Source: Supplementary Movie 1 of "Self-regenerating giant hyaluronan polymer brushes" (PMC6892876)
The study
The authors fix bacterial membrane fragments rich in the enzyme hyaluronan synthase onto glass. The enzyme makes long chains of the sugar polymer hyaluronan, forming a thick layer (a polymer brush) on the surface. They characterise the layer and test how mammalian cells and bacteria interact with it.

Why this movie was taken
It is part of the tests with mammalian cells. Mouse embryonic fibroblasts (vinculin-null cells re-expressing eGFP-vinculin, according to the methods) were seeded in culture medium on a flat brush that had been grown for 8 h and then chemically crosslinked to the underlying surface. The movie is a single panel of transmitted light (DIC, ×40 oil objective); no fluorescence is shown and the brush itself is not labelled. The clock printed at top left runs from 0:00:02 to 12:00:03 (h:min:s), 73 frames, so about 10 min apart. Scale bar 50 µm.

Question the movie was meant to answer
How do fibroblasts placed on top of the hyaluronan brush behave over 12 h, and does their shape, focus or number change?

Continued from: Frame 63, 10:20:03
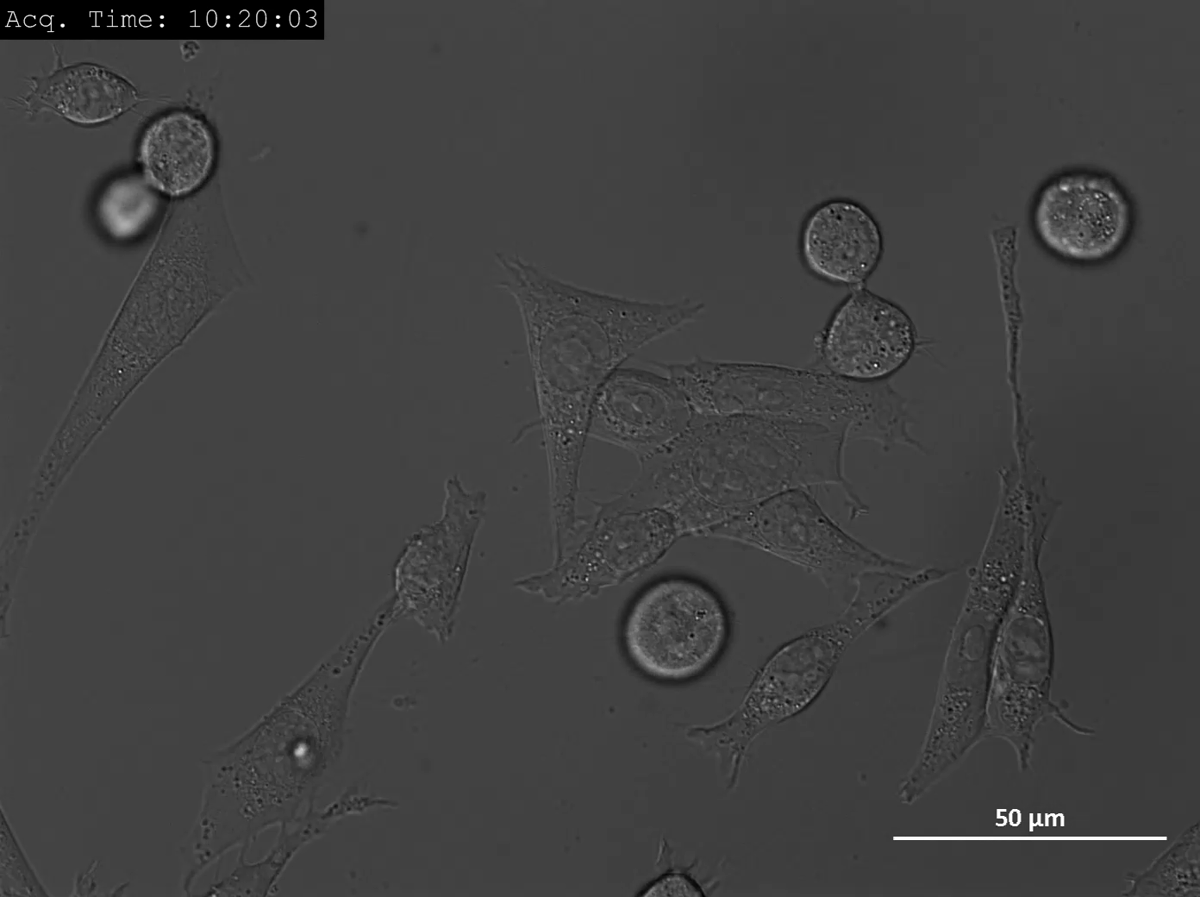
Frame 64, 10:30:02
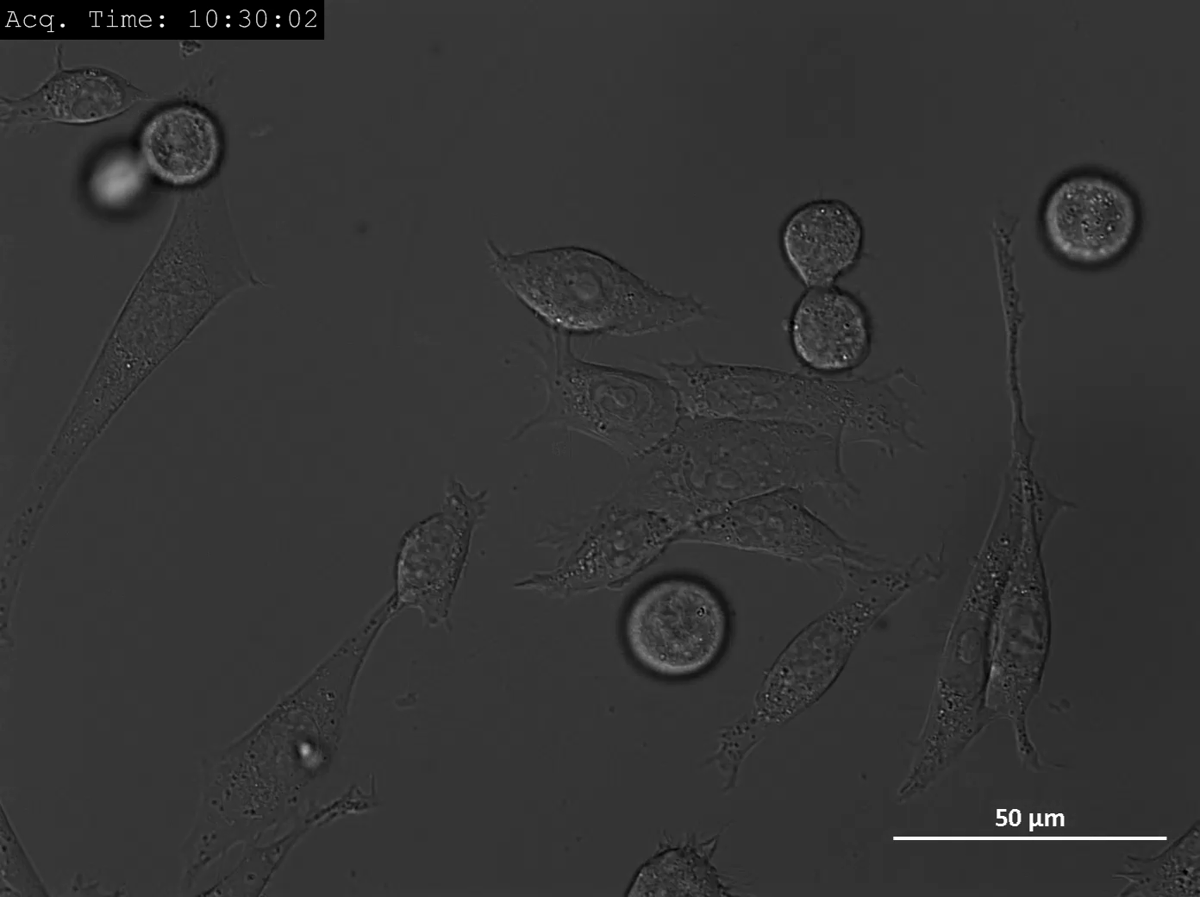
One fibroblast in the central cluster lets go of a long hold, and its neighbour spreads. The three-armed cell loses its tail, about 40 µm long, within ten minutes, while its other two tips stay almost in place, leaving a spindle strung between them. Actomyosin tension probably pulled the tail free as its adhesions failed, so grip differs between arms of the same cell. The oval cell beneath broadens to about 30 µm, with a curved lamella reaching into the vacated space; part of it may have been hidden before.

The new daughters remain joined. The lower one loses its points and spikes, becomes round and swings about 7 µm toward a line below its sister, so it probably lost its last surface hold. The spheres below the cluster and at upper right show no furrow, leaving mitosis unconfirmed, though the latter's edge has smoothed. The compact cell at the bottom edge moves further into view, bristling with spikes and probably respreading.

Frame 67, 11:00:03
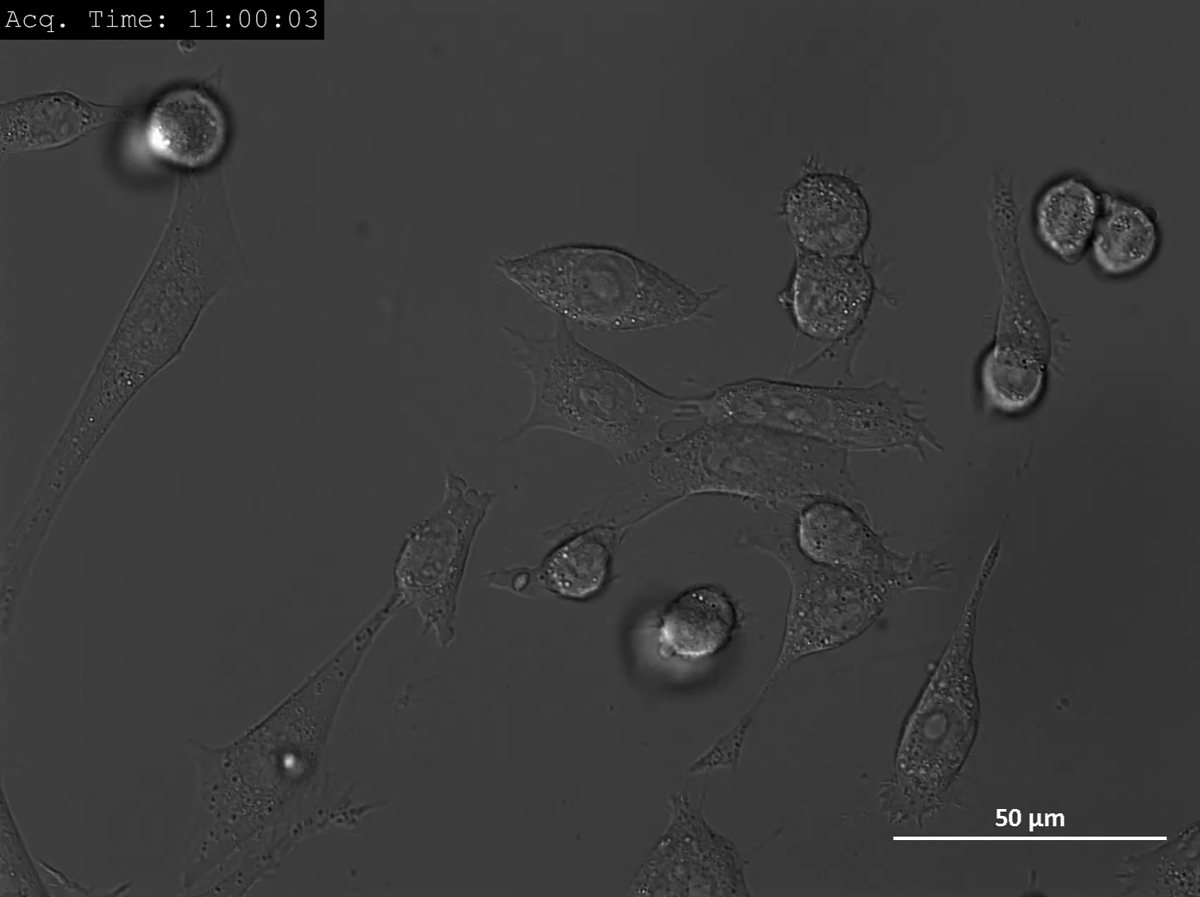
Two suspected mitoses resolve into division. The upper-right sphere is still single and barely oval at 10:50, then two touching daughters about 11–12 µm across at 11:00, so furrowing took under ten minutes. The sphere below the cluster shrinks abruptly from 18 to about 13 µm by 10:40, with a blurred body behind it. It probably divided along a tilted axis, leaving one daughter raised, since no furrow was caught. The earlier central pair grows spikes and loses its dark rims by 11:00, regaining a hold about 50 minutes after furrowing.

Between 10:50 and 11:00 adhesions also fail suddenly. The right spindle loses its lower hold and its nucleus-bearing body recoils about 36 µm toward its upper tip, rounding there, while its partner stays attached. The cluster's two lowest cells part and round in opposite directions, opening a gap; one ends against the cell below. Such speed suggests stored actomyosin tension released by broken contacts rather than crawling, although mitotic rounding of either cluster cell cannot be excluded yet.

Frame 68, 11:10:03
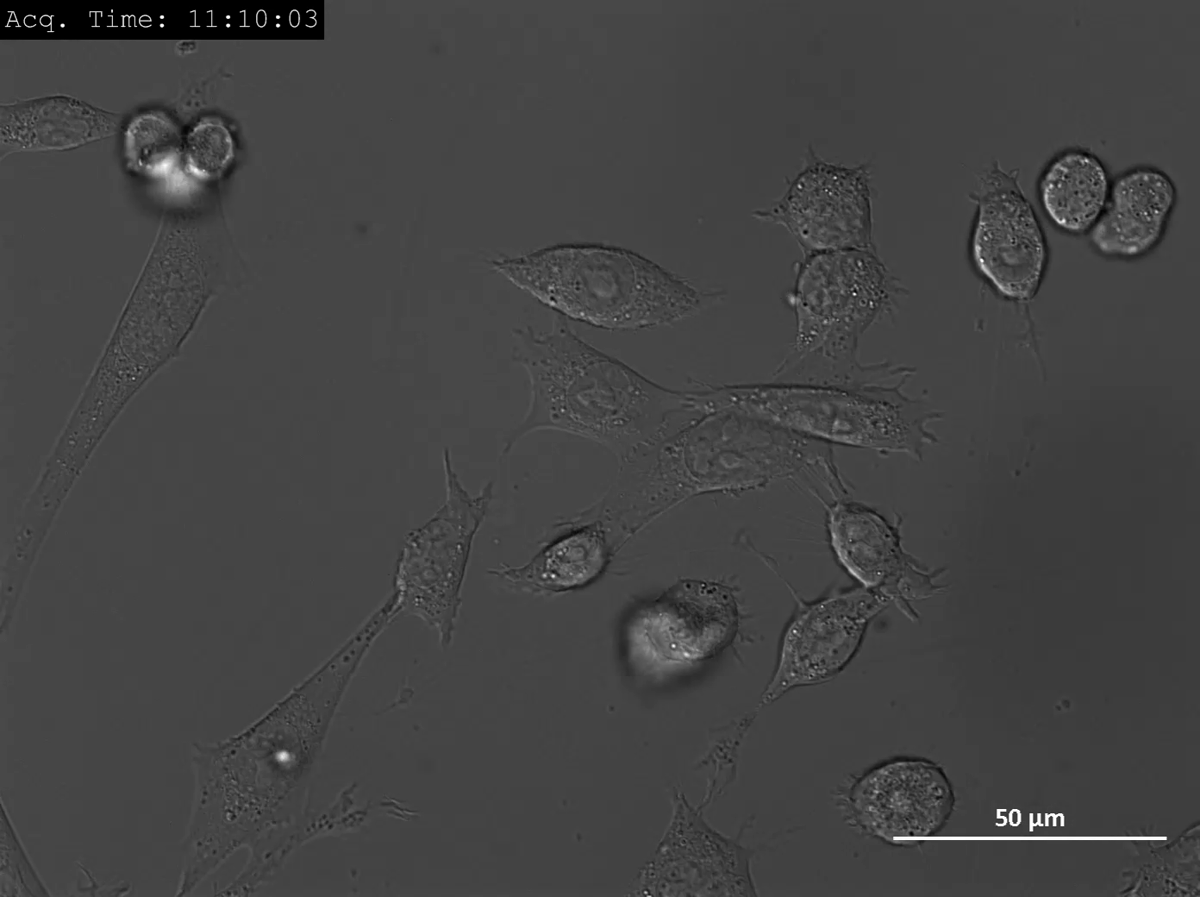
The upper-left fibroblast has probably divided. Its roughly 14 µm sphere is replaced by two touching spheres about 10 µm across, while a blurred third body beside them is probably the raised neighbour. Simple regrouping with that neighbour is less likely, but no furrow was caught.

Stored tension continues to break holds. The right spindle's body moves a further 25 µm or so toward its upper tip and becomes a compact oval trailing fibres. Its lower partner now releases its long upper tail and gathers at its opposite end as a spiky 18 µm cell; mitotic rounding is possible there.

The two cluster cells that rounded at 11:00 have regrown points and spikes without dividing, favouring recoil over mitosis. The cell beneath the larger one narrows into a spindle as its broad sheet withdraws, leaving thin strands.

Daughters re-engage at different rates: the central pair grows corners and a lower fringe, and the spiky daughter below the cluster flattens under its still-raised probable sister, while the upper-right pair remains rounded.

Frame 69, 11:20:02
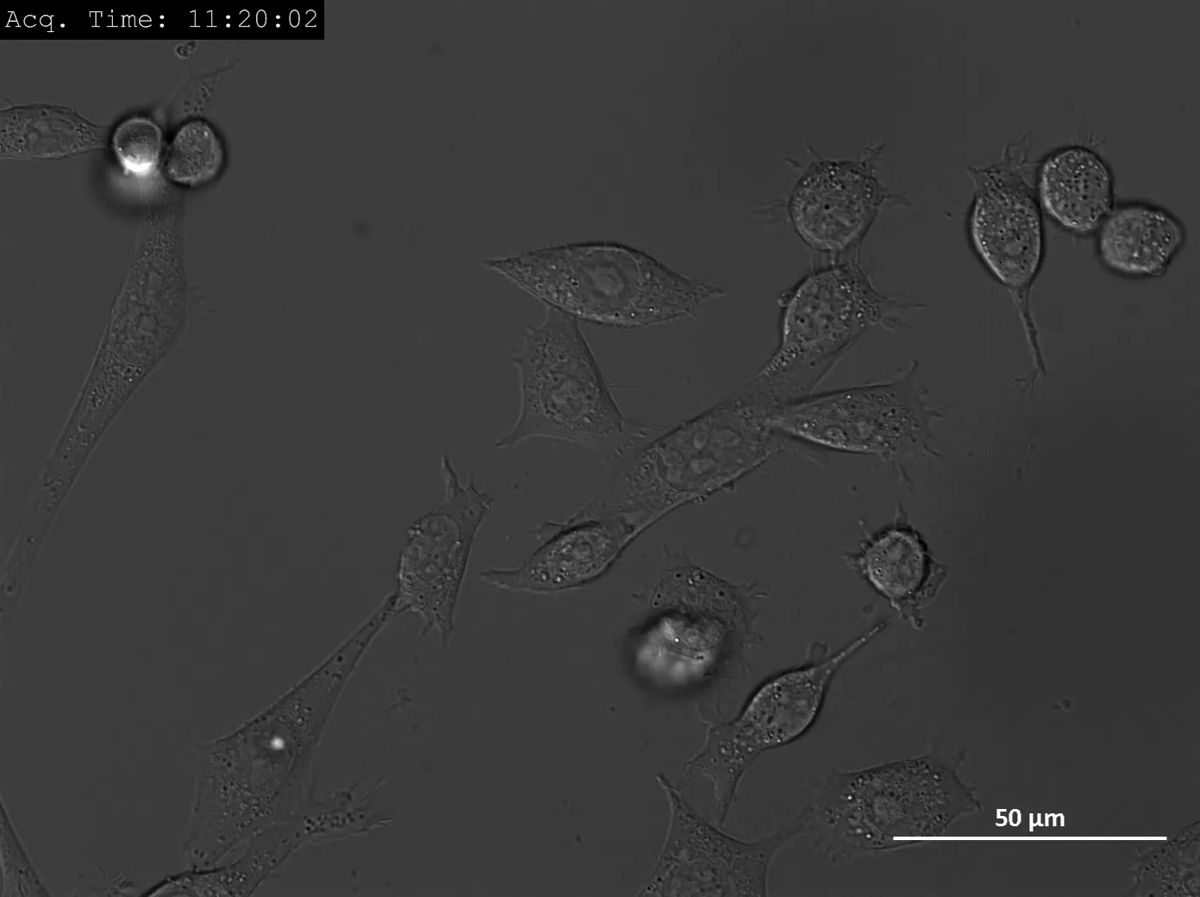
The fibroblasts keep exchanging holds, and one suspected mitosis now looks like a pause. The spiky 18 µm sphere near the lower edge flattens within ten minutes to about 30 µm, with corners and a thin fringe, so it had recoiled rather than entered mitosis.

Contacts between cells fail too. The two lower-right cluster cells part: the upper becomes a compact, spiky ball, while its partner's body shifts roughly 13 µm away, leaving one thin arm toward the old contact. Tension probably pulled that body toward its better-anchored end. In the central pair, the upper daughter rounds again among radiating spikes as its sister stretches a tail into the cluster, so its recent hold was weak.

The upper-right daughters remain round but their centres sit further apart, while their neighbour extends a process about 15 µm long. The upper-left spheres stay small and distinct, consistent with division; the third body is blurred and overlaps the edge of the left sphere, probably raised above it.

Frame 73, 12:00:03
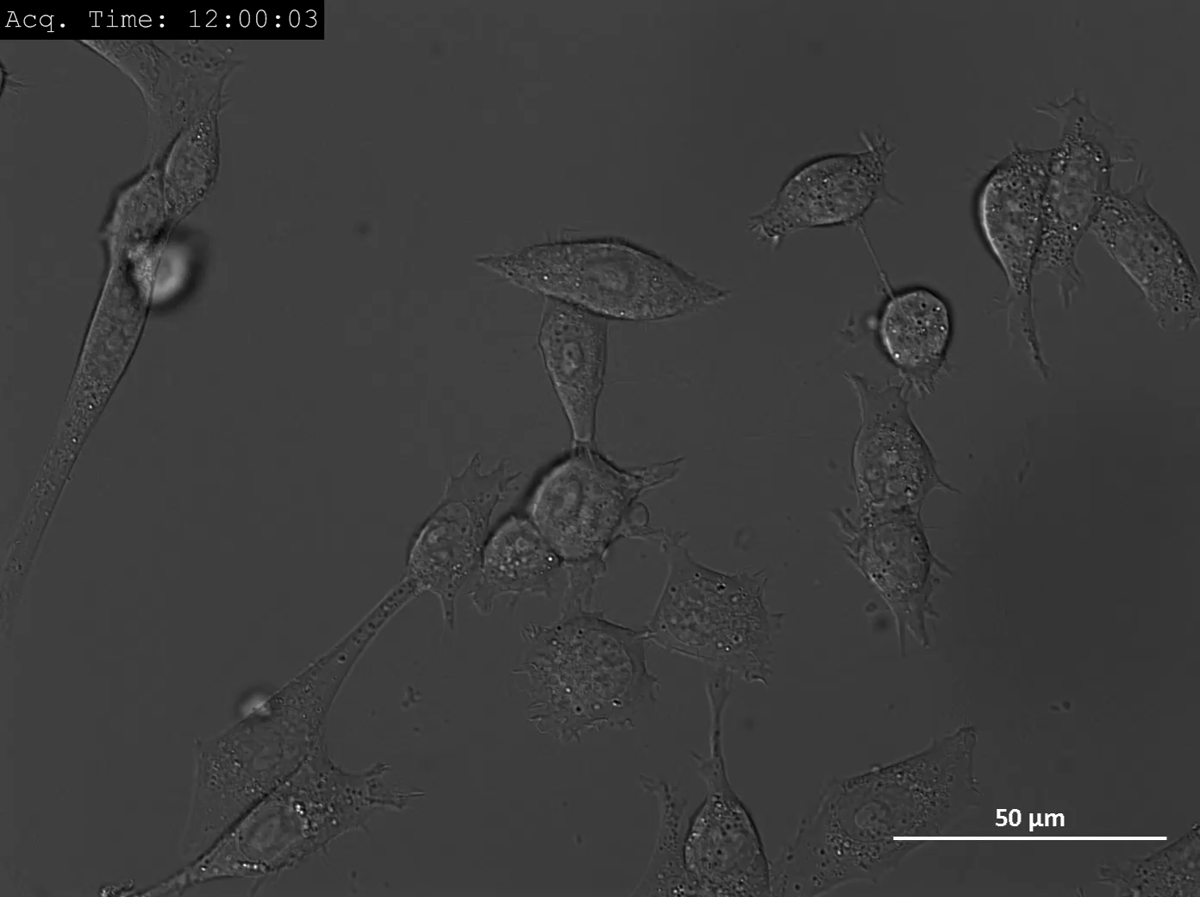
The fibroblasts end as a dividing, crawling population with real but reversible holds. By 11:30 the long flat cell in the cluster breaks its upper contacts and recoils about 25 µm toward its lower neighbour; the cell to its right and the lower central daughter round up too, probably as tension stored across their shared contacts is released. The lower spindle also rounds away from its arm, then respreads. The central daughters drift apart, drawing out a 14 µm strand, perhaps an uncut bridge or a retraction fibre.

The raised cell below the cluster lands by 11:40 and spreads to about 24 µm by 12:00, supporting contact as its missing cue. The upper-right daughters spread within an hour of furrowing. At upper left, both spheres elongate along their neighbour while the raised body stays blurred and separate.

About 25 cells are visible, against about seventeen initially, through divisions plus traffic across the field. Starting on a brush thus does not prevent spreading or proliferation. Whether the cells still hold the brush or have cleared it and gripped the base is not visible; other cells can degrade substrate-bound hyaluronan at their adhesions [PMC8042168]. Without bare glass its effect on grip also stays unmeasured.

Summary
Fibroblasts settle on an invisible hyaluronan layer, replace blebbing with actin-driven protrusion, and then crawl and divide. At 0:00:02 the cells are compact, many of them blebbing, and for the first hour most slide with little grip, probably drifting passively. The left-edge cell flattens from about 0:40. By 1:10–1:20 others grow spikes, and one makes a thin lamella. Attachment spreads unevenly until about 4:40, and some early holds fail.

Spread cells then polarise and pull themselves along, releasing their tails, probably by actomyosin traction. Some recoil tens of micrometres within ten minutes, so their adhesions bear load but let go readily. Rounded cells divide around 3:10, 3:20, 5:10, 10:10 and 11:00, with two further probable divisions around 10:40 and 11:10. The first two parents had stayed compact since seeding; the later ones round up from a spread state about 40–60 minutes before dividing. Most daughters respread, within an hour or after several hours. At 12:00 most cells are spread or spiky, in one shifting, loosely connected population. Vinculin presumably supports these holds, but this movie does not show it.

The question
The movie answers partly. Shape clearly changes: compact, blebbing cells (0:00:02) become flat or spindle-shaped (1:20:02, 4:40:03), with repeated rounding for division or after recoil (10:20:03). Focus also changes: one cell of the central trio is blurred from 0:20 to 1:10 and sharpens by about 2:40 before it spreads, and others blur when raised on neighbours or after division and sharpen on landing. Most spread cells share one focal plane by the end. Number rises from about seventeen to about 25 visible cells (12:00:03), through observed divisions plus traffic across the field. Cells therefore survive, spread and proliferate. The published description of the movie says that they hover above the brush, then digest it and adhere to the substrate beneath. The early sliding, blurring and later landing are compatible with that, but whether cells sit on the brush, penetrate it or degrade it cannot be seen, and without bare glass its effect on spreading speed or grip is unmeasured.

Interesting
1. Spread cells recoil abruptly, as the right spindle does at 10:50–11:00, its body moving about 36 µm. Their anchorage may be sparse: weak CD44 binding to hyaluronan, or integrin adhesions in patches where the brush has been cleared, as some cells do at their focal adhesions [PMC8042168]. The recoil is certain, its cause a guess. Compare glass, block CD44 or integrins, label the brush and digest it with hyaluronidase, and image eGFP-vinculin with traction forces.

2. Time from division to respreading differs greatly. The second pair divides at 3:20 and lands only from 6:40, but its parent never visibly spread, so mitosis need not have cost it any grip. The upper-right pair, from a parent that had been spread, respreads within an hour. Contact is probably the limiting step, and prior adhesion, perhaps through retraction fibres, may shorten the wait; in other cells mitosis blocks reinforcement of new integrin adhesions [PMC10104879]. With few pairs this is tentative. Image retraction fibres and height in three dimensions through mitosis on brush and glass.

3. Spreading starts at very different times, from about 0:40 to beyond 3:00, and blebs usually subside before spikes appear. Cells may differ in cortical recovery, cell-cycle stage or receptor level, or the brush may vary locally. The variation is clear, its source is not. Label brush, CD44, actin and cell-cycle stage together, and inhibit myosin.

